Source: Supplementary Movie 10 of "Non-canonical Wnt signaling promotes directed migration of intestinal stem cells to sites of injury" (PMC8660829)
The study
The authors image live, whole intestines dissected from adult female Drosophila and kept in culture, to study how intestinal stem cells (ISCs) behave after tissue damage and which genes affect that behaviour.

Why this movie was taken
It belongs to a set testing regulators of actin assembly. Arp3 is part of the Arp2/3 complex, which promotes actin nucleation and branching. Arp3 RNAi and a cytoplasmic fluorescent protein (called GFP in the movie description, eYFP in the main text) were expressed in ISCs for four days. The fly was fed Ecc15, a bacterium that damages enterocytes, for 16 h before dissection. Single greyscale panel of the posterior midgut (R4 region), spinning disk confocal; labelled cells are bright. Coloured dots and trailing lines are manual tracks added by the authors, following the edge of a protrusion or, in cells without one, the most distal part of the cell cortex. One frame per 10 min, 16 frames; printed clock (h:min:s) runs from 00:00:00 to 02:30:00. Field 81 × 81 µm; no scale bar.

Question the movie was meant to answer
How do the shape and position of ISCs with Arp3 knocked down behave over time in an infected intestine?

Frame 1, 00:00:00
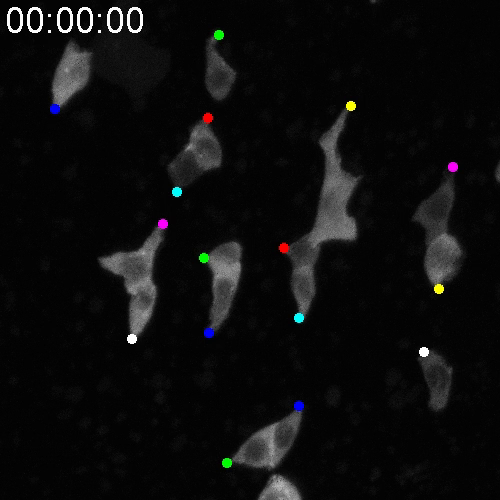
The posterior midgut is a single-layered epithelium of large absorptive enterocytes, unlabelled here and filling the dark space, with small intestinal stem cells (ISCs) scattered at their base. ISCs normally divide to replace lost enterocytes, and Ecc15 damage is known to speed this up. In other cell types, Arp2/3 nucleates branched actin that pushes the membrane outward, so lowering Arp3 tests whether ISCs need such networks to extend protrusions, change shape or relocate in damaged tissue.

At the start, after 16 h of infection, the eYFP-filled cells lie singly or in touching groups, mostly pairs, with nuclei visible as dimmer ovals in many of them. The pairs are probably recent sisters or an ISC with an early daughter that inherited eYFP, since the label alone does not assign fate. A large, very faint cell near one bright cell may be a more differentiated descendant.

Many cells are tapered or angular rather than round. One large cell in the central cluster extends a long process, and a neighbouring pair has two pointed arms. Arp3-depleted cells can therefore hold elongated shapes, perhaps through residual Arp3, unbranched actin, microtubules or squeezing between enterocytes. Whether these extensions are active or static needs later frames.

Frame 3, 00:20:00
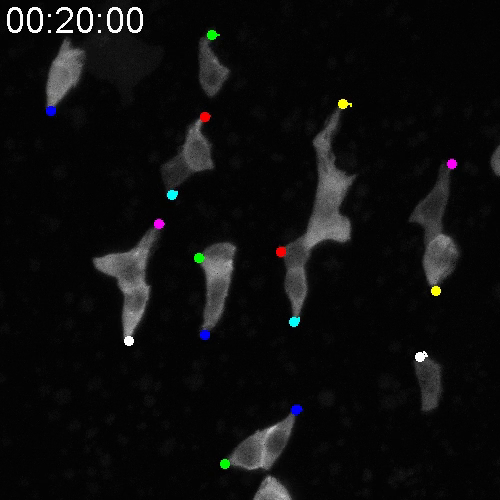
The Arp3-depleted ISCs largely hold their shapes and places over these 20 minutes. Nearly all the labelled cells, including the faint large one, shift the same way by about 1 µm or less while keeping their neighbours. The whole gut has therefore probably moved slightly, through residual muscle contraction or settling, rather than the cells migrating. The long process of the central cell and the two arms of the forked pair persist at similar length, so existing extensions can be stable despite the knockdown.

The clearest remodelling is in the pair nearest the upper single cell: its brighter member narrows from a rounded end to a tapered tip, while its dimmer partner appears smaller. The cortex can thus still deform, perhaps through actomyosin tension, residual Arp3, or pushing by enterocytes; a slight change in focal depth could contribute. No cell divides or sends out a long new protrusion, but 20 minutes is too short to call these cells immobile.

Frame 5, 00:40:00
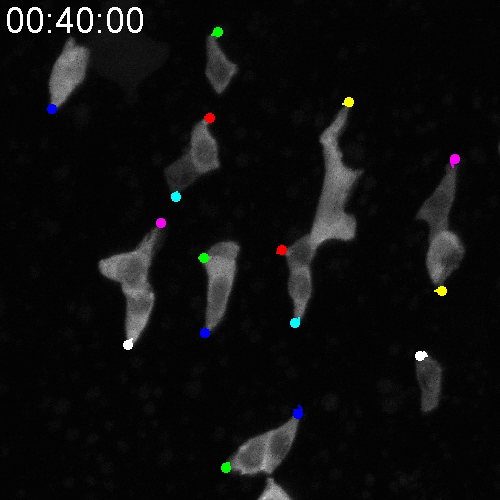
The Arp3-depleted ISCs remain in place relative to one another, and the tissue itself accounts for most of the motion. Most labelled cells move sideways together by roughly 1 µm, mainly in the second ten minutes, while the lower right single cell barely shifts. Along the cells' common long axis the upper single cell and the lowest pair move about 0.6 µm in opposite directions, so the gut is probably stretching or tilting as well as drifting, perhaps through residual visceral muscle activity.

The clearest shape change is in the cell just beyond the lowest pair. Its blunt, dome-like end narrows to a point by 00:40 and nearly closes the dark gap to the pair's junction. Active extension, squeezing between enterocytes or a changed optical plane could each produce this, and nothing here reports actin.

The long central process keeps its length and bend, and the forked pair's lateral arm becomes blunter. In the pair below the upper single cell, the tapered member fills out again, so its earlier narrowing was probably partly a focus effect. No cell divides or extends a long new protrusion.

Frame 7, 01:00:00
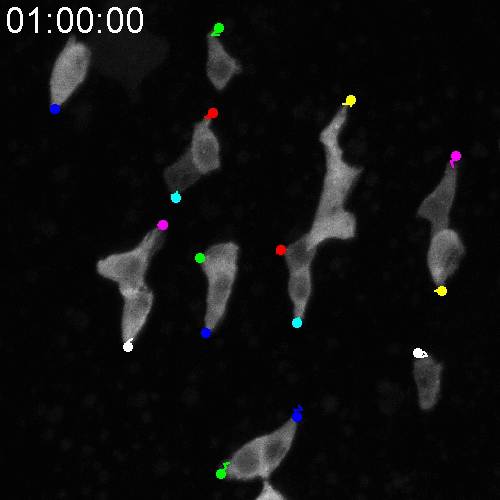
The Arp3-depleted ISCs still hold their positions among their neighbours after an hour, with only micron-scale changes at their edges. The upper single cell moves as a unit by about 0.6 µm along its long axis, while the lowest pair and the cell below it shift together the opposite way by roughly 0.7–1 µm, more of it in the first ten minutes. Those opposing shifts strengthen the case for slight stretching or tilting of the gut rather than crawling.

The point of that lower cell now joins the lowest pair's junction through a thin, brightening bridge, so the two have probably come into contact, although eYFP cannot show a junction. The brighter member of the pair below the upper single cell also draws its tip into a thin point, by somewhat under 1 µm, while its base stays nearly fixed. Residual Arp3 or unbranched actin could push out either tip, but tissue stretch or focus could also contribute.

The long central process and both arms of the forked pair persist. The longer arm shows a dimmer strand alongside a brighter one, perhaps two apposed processes or a fold. No cell divides.

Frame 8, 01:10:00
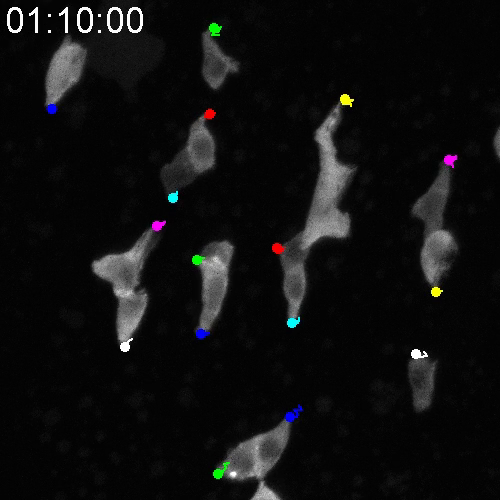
The forked pair loosens its contact in these ten minutes: a notch opens on one side of the junction, and the isthmus joining the two cells narrows from about 4.5 to 3.6 µm. The partners could be partly separating through contractility or reduced adhesion; a tilt that uncovers a gap could give a similar picture.

The whole gut also carries the Arp3-depleted ISCs sideways again. Nearly every labelled cell shifts the same way by about 0.5–1 µm, and another labelled cell comes back into view at the field's edge. Neighbours keep their spacing, so this is probably tissue movement rather than crawling.

The short central column has had a dim cap above a brighter band since the start; the border between them now sharpens, which makes two touching cells plausible. No rounding or cleavage suggests a division. A bright spot appears in one cell of the lowest pair, perhaps a vesicle or eYFP aggregate, though one frame cannot tell.

The upper single cell's side nub reaches about 0.3 µm farther. The long central process persists.

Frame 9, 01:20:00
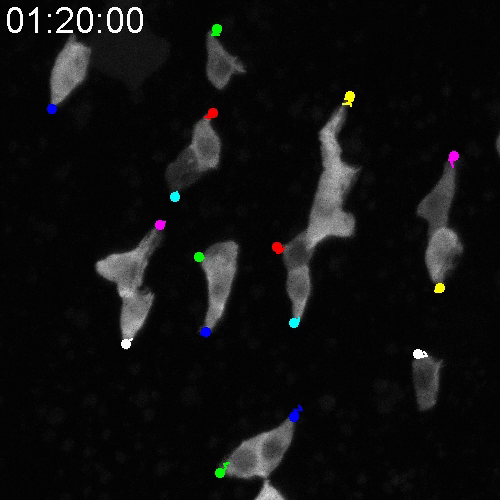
The gut wall carries the Arp3-depleted ISCs along once more: nearly every labelled cell, and the faint large cell, moves the same way by about 0.7 µm with neighbour spacing kept. The pair at the far side also shifts slightly along its long axis, so the tissue is probably rotating or stretching a little. This is passive transport rather than crawling.

In the short central column, the bright band disappears and the cap becomes nearly continuous with the body, leaving only a dimmer corner. This weakens my earlier reading of two touching cells; it could be one folded cell, or two whose overlap has changed with tilt or focus. The bright spot in the lowest pair also vanishes, so it was transient or left the optical plane.

The upper single cell's side nub sharpens and reaches perhaps 0.3 µm farther from its body, a small candidate protrusion. The long process and forked arms persist, and no cell divides.

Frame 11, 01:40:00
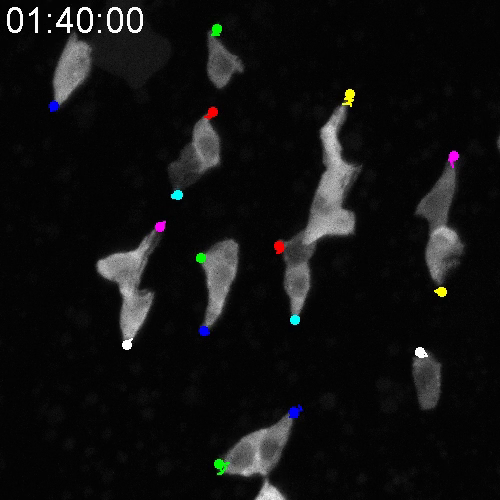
The Arp3-depleted ISCs make only small edge changes and keep their places among their neighbours, so shape maintenance continues. The upper single cell draws its side nub back by about 0.5 µm, undoing most of the roughly 0.7 µm it had gained since 01:00. It grew as a narrow finger from one corner, stepwise over several frames, and shortened stepwise, so it is best read as a brief, abortive protrusion, although focus may contribute. The lower right single cell likewise loses a small pointed corner, mostly in the second ten minutes, perhaps through local retraction or a slight tilt.

The forked pair's isthmus continues to thin, from about 3.4 to 2.9 µm, so the partners' looser contact is not a single-frame flicker. The lowest pair shifts by roughly 0.5 µm, probably with the stretching tissue, and the far-side pair moves by no more than about 0.3 µm.

In the short central column, a faint seam and then two dim, nucleus-like ovals make two touching cells plausible again. The long process and forked arms persist, and no cell divides.

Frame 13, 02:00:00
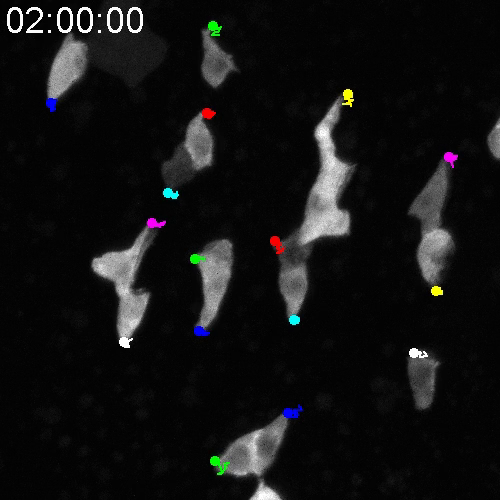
The gut carries the Arp3-depleted ISCs sideways again, almost entirely in the second ten minutes, when most labelled cells and the faint large cell move together by roughly 1 µm. The cell at the far edge comes further into view with the same drift. The forked pair's long arm shifts more than its base, so the tissue probably also rotates or shears slightly.

On top of this, individual cell edges fluctuate. The upper-left cell's lower tip draws back by up to about 1 µm while the adjoining faint cell stays put, then partly returns. The lower right single cell's pointed corner reappears after staying blunt, so its earlier loss was not a lasting retraction; reversible cortical movement or tilt fits better. The long central process keeps its form, and the forked pair's isthmus thins a little more, to about 2.6 µm.

Most cells are also brightening, by roughly 8–18% here, against an unchanged background. They may be accumulating eYFP, though a better focal depth could contribute; the dimmer member of the pair below the upper single cell does not brighten.

A dimmer cap is again distinguishable in the short central column, favouring two overlapping cells without proving it. No cell divides or leaves its neighbours.

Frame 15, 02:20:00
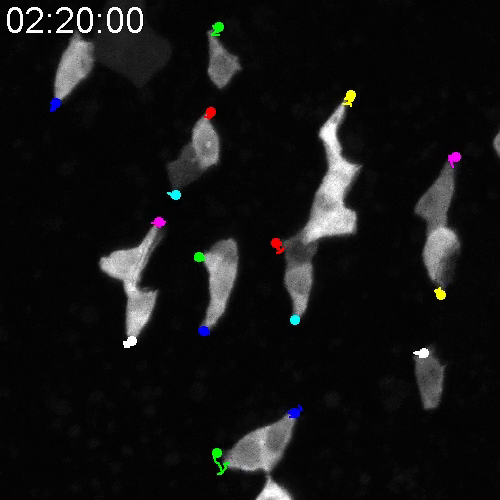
The gut now carries the Arp3-depleted ISCs back the way they had been drifting. Nearly every labelled cell, and the faint large one, moves about 1 µm together, mostly in the second ten minutes, and the cell at the far edge slips partly out of view. A reversal shared by separated cells fits the gut wall relaxing or shifting far better than crawling. The lowest pair and the cell touching it also shift about 0.7 µm lengthwise, probably local stretch or rotation.

Two ISCs show weak edge activity of their own. The lower right single cell puts out a small dim knob, under about 1 µm, at its upper end, and a dim fringe reaches out from the lowest pair's outer tip. Both could be thin protrusions or cytoplasm just outside the optical plane. The upper single cell's side nub meanwhile blunts again, supporting reversible fluctuation at the cortex.

The forked pair's long arm still shows the seam along its length, so it may be two apposed processes or a fold. A bright spot appears over the nuclear region of the brighter cell below the upper single cell and persists for two frames, perhaps a vesicle or eYFP aggregate. The long central process persists, and no cell divides.

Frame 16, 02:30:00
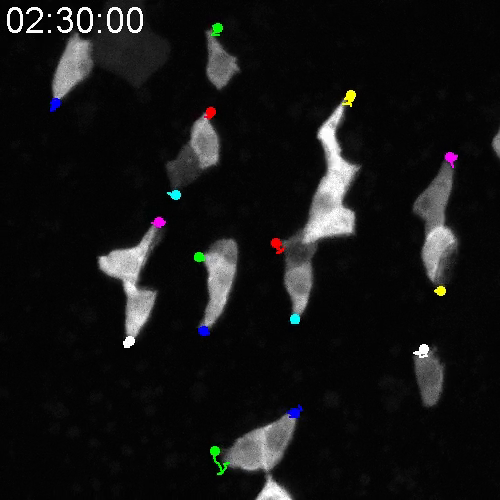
The Arp3-depleted ISCs end the movie in essentially the places where they were first tracked. In this last interval most of them slip together by only about 0.2 µm, back against the larger shift of the previous ten minutes, so the gut is still rocking slightly rather than carrying the cells off. The lower right single cell's body moves no farther, while its small dim knob stays out; the dim fringe at the lowest pair's outer tip also persists.

Cell contacts look different: a bright seam sharpens between the two lowest sisters or neighbours, the short central column's dim cap separates more clearly from its body, and the far-side pair's lower cell shows a crisper edge beside its dim flank. Overlapping cells or folded edges seen at a slightly new depth probably explain these. The forked arm's long-standing seam fades, and the bright spot below the upper single cell disappears. The forked pair's isthmus is now about half its starting width.

Across 150 minutes, existing extensions persisted, edges fluctuated by about a micron, and I saw no division or sustained crawling. That is consistent with Arp2/3 supporting ISC motility, but only a matched control could show that the knockdown causes this stillness.

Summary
The R4 midgut is an epithelial sheet of enterocytes with intestinal stem cells (ISCs) at its base. Ecc15 damages the enterocytes, which is known to drive ISCs to replace them. Arp2/3 builds branched actin that can push membrane outward, and here Arp3 was depleted in ISCs.

Over 150 minutes the eYFP-labelled cells kept their neighbours and mostly their shapes. The gut itself caused most displacement: separated cells rocked sideways together by about 1 µm, notably at 02:00 and back at 02:20, and the field stretched lengthwise by a few microns at most. The central cell's long process and the forked pair's arms persisted throughout. Edges fluctuated by about a micron; the upper single cell's side nub grew about 0.7 µm from 01:00 to 01:20 and then shortened.

Three slower changes stand out. The cell at the lower edge narrowed from a dome to a point by 00:40 and was bridged to the lowest pair from about 00:50. The forked pair's contact was steady for an hour, notched at 01:10 and kept thinning. Most cells also grew 1.5–2.2 times brighter. No cell visibly divided.

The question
In this infected gut, Arp3-depleted ISCs kept elongated or angular shapes, made small local changes and did not migrate visibly: the arrangement at 00:00 is still recognisable at 02:30. Nearly all tracked ends finished within about 1.5 µm of their start, much of it shared drift. The largest track, at the lowest pair's outer tip, ends near 2.7 µm; a dim fringe reaches it, so it may follow a thin protrusion, but the cell body did not crawl.

The study's other movies make this stillness informative. In its infected gut without knockdown, ISC nuclei travel roughly 5–13 µm in 160 minutes, of which about 4 µm may be shared drift. With Klar knockdown in an infected gut, one protrusion end advances about 19 µm within 70 minutes. ISCs in an uninfected gut barely move, much as here. This supports a need for Arp3 in damage-induced motility, but single guts without knockdown measurements do not prove it, and short protrusive changes show that edges are not frozen.

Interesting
1. The forked pair's contact narrows from about 4.5 to 2.3 µm, starting at 01:10 and continuing to the end. The partners may be separating, perhaps by contractility or reduced adhesion. Extended progenitor contact in regenerating midguts is linked to Notch signalling and rapid differentiation (PMC5510897), so losing contact might matter for fate. I am moderately confident in the shape change and unsure of its cause, since tilt could contribute. Z-stacks with E-cadherin and myosin reporters would test it.

2. The lower-edge cell forms a point against the lowest pair's junction by 00:40, and the bridge lasts, thinner at times, to 02:30. It could be seeking contact, or be pulled or squeezed into shape. My confidence is moderate for the shape and low for active protrusion. Imaging F-actin and membrane, with formin inhibition, could tell whether unbranched actin drives it.

3. eYFP brightens in most cells, most strongly in the long central cell, while the background stays level. Two dim cells, each touching a brightening partner, scarcely change. Driver activity may have been lost in those two, as expected of daughters leaving the stem-cell state, or focus and cell thickness may have changed. My confidence is low for the fate reading. Delta and Notch-activity reporters, with a second constant fluorophore for normalisation, would test it.

